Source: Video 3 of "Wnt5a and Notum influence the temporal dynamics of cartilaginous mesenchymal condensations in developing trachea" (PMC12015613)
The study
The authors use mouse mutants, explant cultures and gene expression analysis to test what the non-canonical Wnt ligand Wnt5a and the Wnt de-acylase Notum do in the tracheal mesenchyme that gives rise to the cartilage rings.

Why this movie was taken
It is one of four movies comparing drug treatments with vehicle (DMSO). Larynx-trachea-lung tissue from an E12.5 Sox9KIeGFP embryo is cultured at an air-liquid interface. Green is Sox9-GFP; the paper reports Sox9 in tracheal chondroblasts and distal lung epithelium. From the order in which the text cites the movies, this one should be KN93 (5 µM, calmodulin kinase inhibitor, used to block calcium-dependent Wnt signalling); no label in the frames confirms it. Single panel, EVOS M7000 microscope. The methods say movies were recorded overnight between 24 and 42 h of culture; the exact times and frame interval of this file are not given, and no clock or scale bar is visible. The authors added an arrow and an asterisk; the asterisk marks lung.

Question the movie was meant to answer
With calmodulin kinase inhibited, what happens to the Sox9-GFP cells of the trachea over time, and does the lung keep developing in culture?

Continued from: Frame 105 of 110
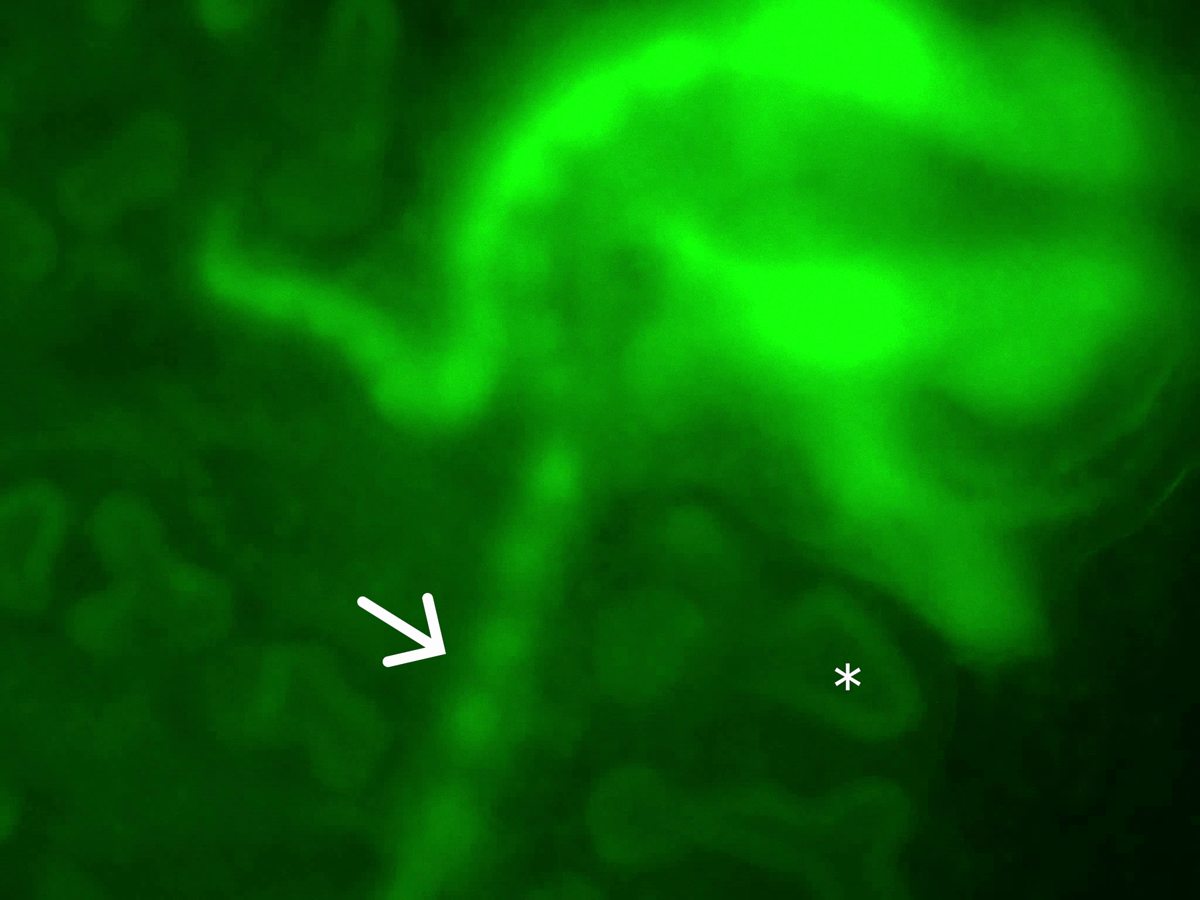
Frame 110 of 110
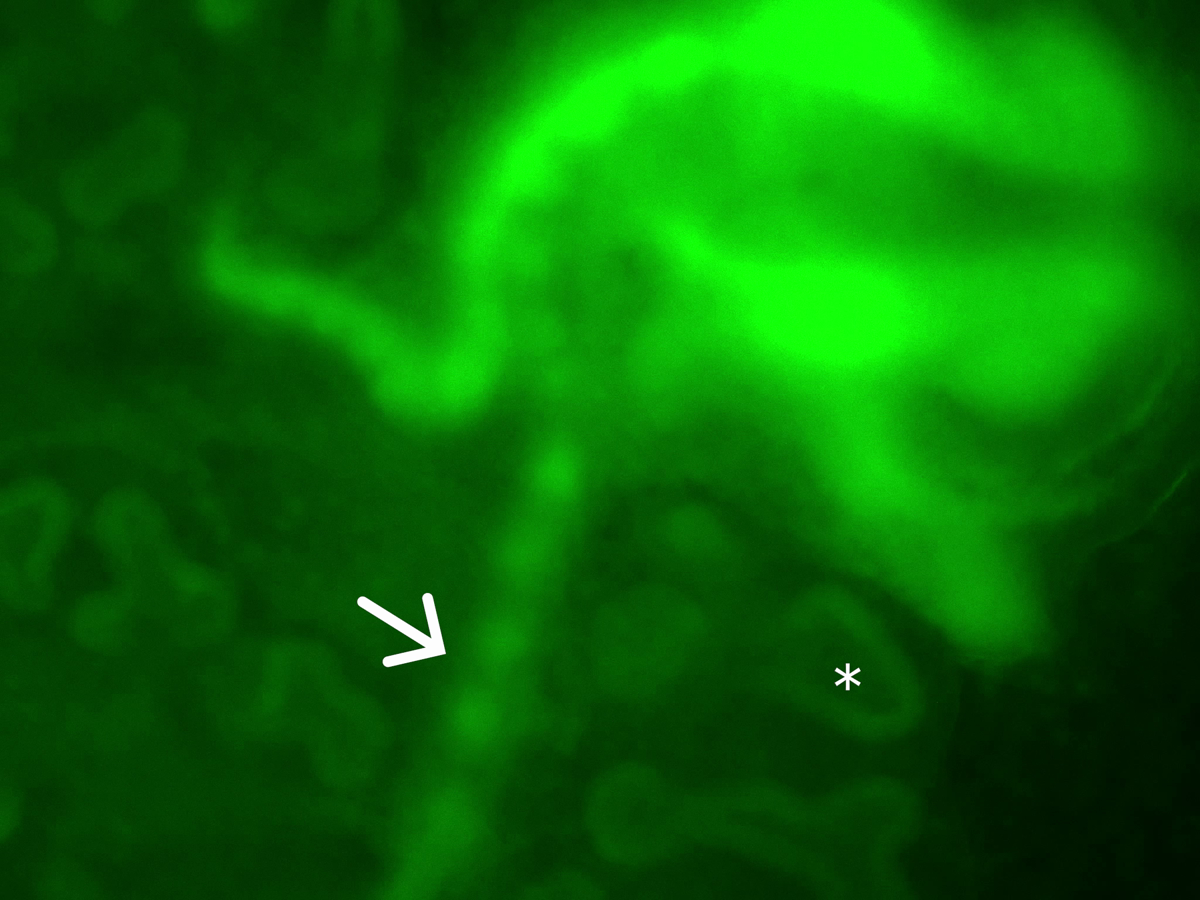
The system does not visibly change over these last few frames, which span only about one time step of the recording, as expected for condensation and branching that have built up slowly throughout the movie. The tracheal chondroblasts end as a beaded Sox9-GFP stripe: the patches keep their spacing, but Sox9-positive tissue still joins them, so clustering is well established without visibly completing separate rings. Persistent signal is consistent with retained cartilage identity, within the limits of a stable reporter.

The lung buds keep their lobed and flared shapes. On the arrow's side the three tips still open into one folded epithelium, as expected of a bud that has branched: its daughters stay connected through a common lumen.

If KN93 is present, calmodulin kinase inhibition leaves Sox9-GFP, periodic clustering and lung branching in place. That clustering was already faintly present when recording began fits the authors' legend, which says KN93 causes earlier condensation than in controls, but one explant cannot establish a shift in timing or show that the drug blocked its target.

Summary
Tracheal cartilage begins as mesenchymal chondroblasts that turn on Sox9 and then cluster at regular intervals into rings, while Sox9-positive distal epithelium builds the lung by branching. If filming followed the methods, the movie lies within about 24–42 h of culture; only frame order is certain.

The tracheal chondroblasts are already weakly clustered at frame 1, with swellings about 5–10% brighter than the stretches between them. The same clusters can be followed throughout: they change little at frames 15–45, stand out more at 59–73, and end 17–21% above the gaps at 110, still bridged by Sox9-positive tissue. Condensation has begun early and sharpened slowly, without visibly completing separate rings. The stripe and bent band drift toward the larynx by about one cluster spacing, probably carried by surrounding tissue.

The lung epithelium reshapes throughout: the bud beside the asterisk arches and hooks by frame 59, the bud below it gains a narrow middle and flared outer end, and a rounded bud on the arrow's side becomes three-tipped by 88. Focus exaggerates some of these changes.

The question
The tracheal Sox9-GFP cells keep their signal and cluster periodically from the start (frame 1), then sharpen (frames 59, 73, 105 and 110). The lung keeps developing: its buds remodel and one branches (frames 73, 88 and 110), which argues against general toxicity.

The authors' legend says that KN93 causes earlier condensation, at 24 h, than in controls, and that lung branching is uneventful. This movie fits that. In the companion movie whose legend mentions 30 h (video 1, probably the vehicle control), the arrowed stripe starts without such a regular series and becomes beaded later; in the ABC99 explant (video 2) it stays nearly smooth. A simple reading is that calcium-dependent Wnt signalling normally restrains the timing of condensation. However, this is one explant per condition, start times are not on the frames, and nothing shows that the drug blocked its target.

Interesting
The clusters gain about 25–34% in Sox9-GFP between frames 1 and 110 and the gaps about 16–19%, while an unclipped part of the laryngeal masses gains about a third. Cartilage precursors may be accumulating Sox9 or packing more densely; in normal tracheas GFP in the condensations also rises from E12.5 to E14.5 [PMC7642454]. Confidence is high for the brightening and low for its cause, since scattered light and display scaling could contribute and companion explants brighten too. Confocal imaging with Sox9 RNA and cell counts would test this.

A row of dim beads links the arrowed stripe to the larynx beside the curved band, whose inner edge is also scalloped by frames 59–88. The two bands are probably the two sides of one Sox9 sheet diverging toward the main bronchi. Confidence is moderate; whole-mount Sox9, Col2a1 and epithelial staining would settle it.

The tapered Sox9-positive projection beside the lung shifts outward between frames 1 and 110, its base moving about as far as its tip, while the stripe drifts toward the larynx. It is therefore probably displaced as the explant spreads or the lung grows, rather than elongating. I am fairly sure of the shift; tracking labelled nuclei, with EdU, would test for growth.

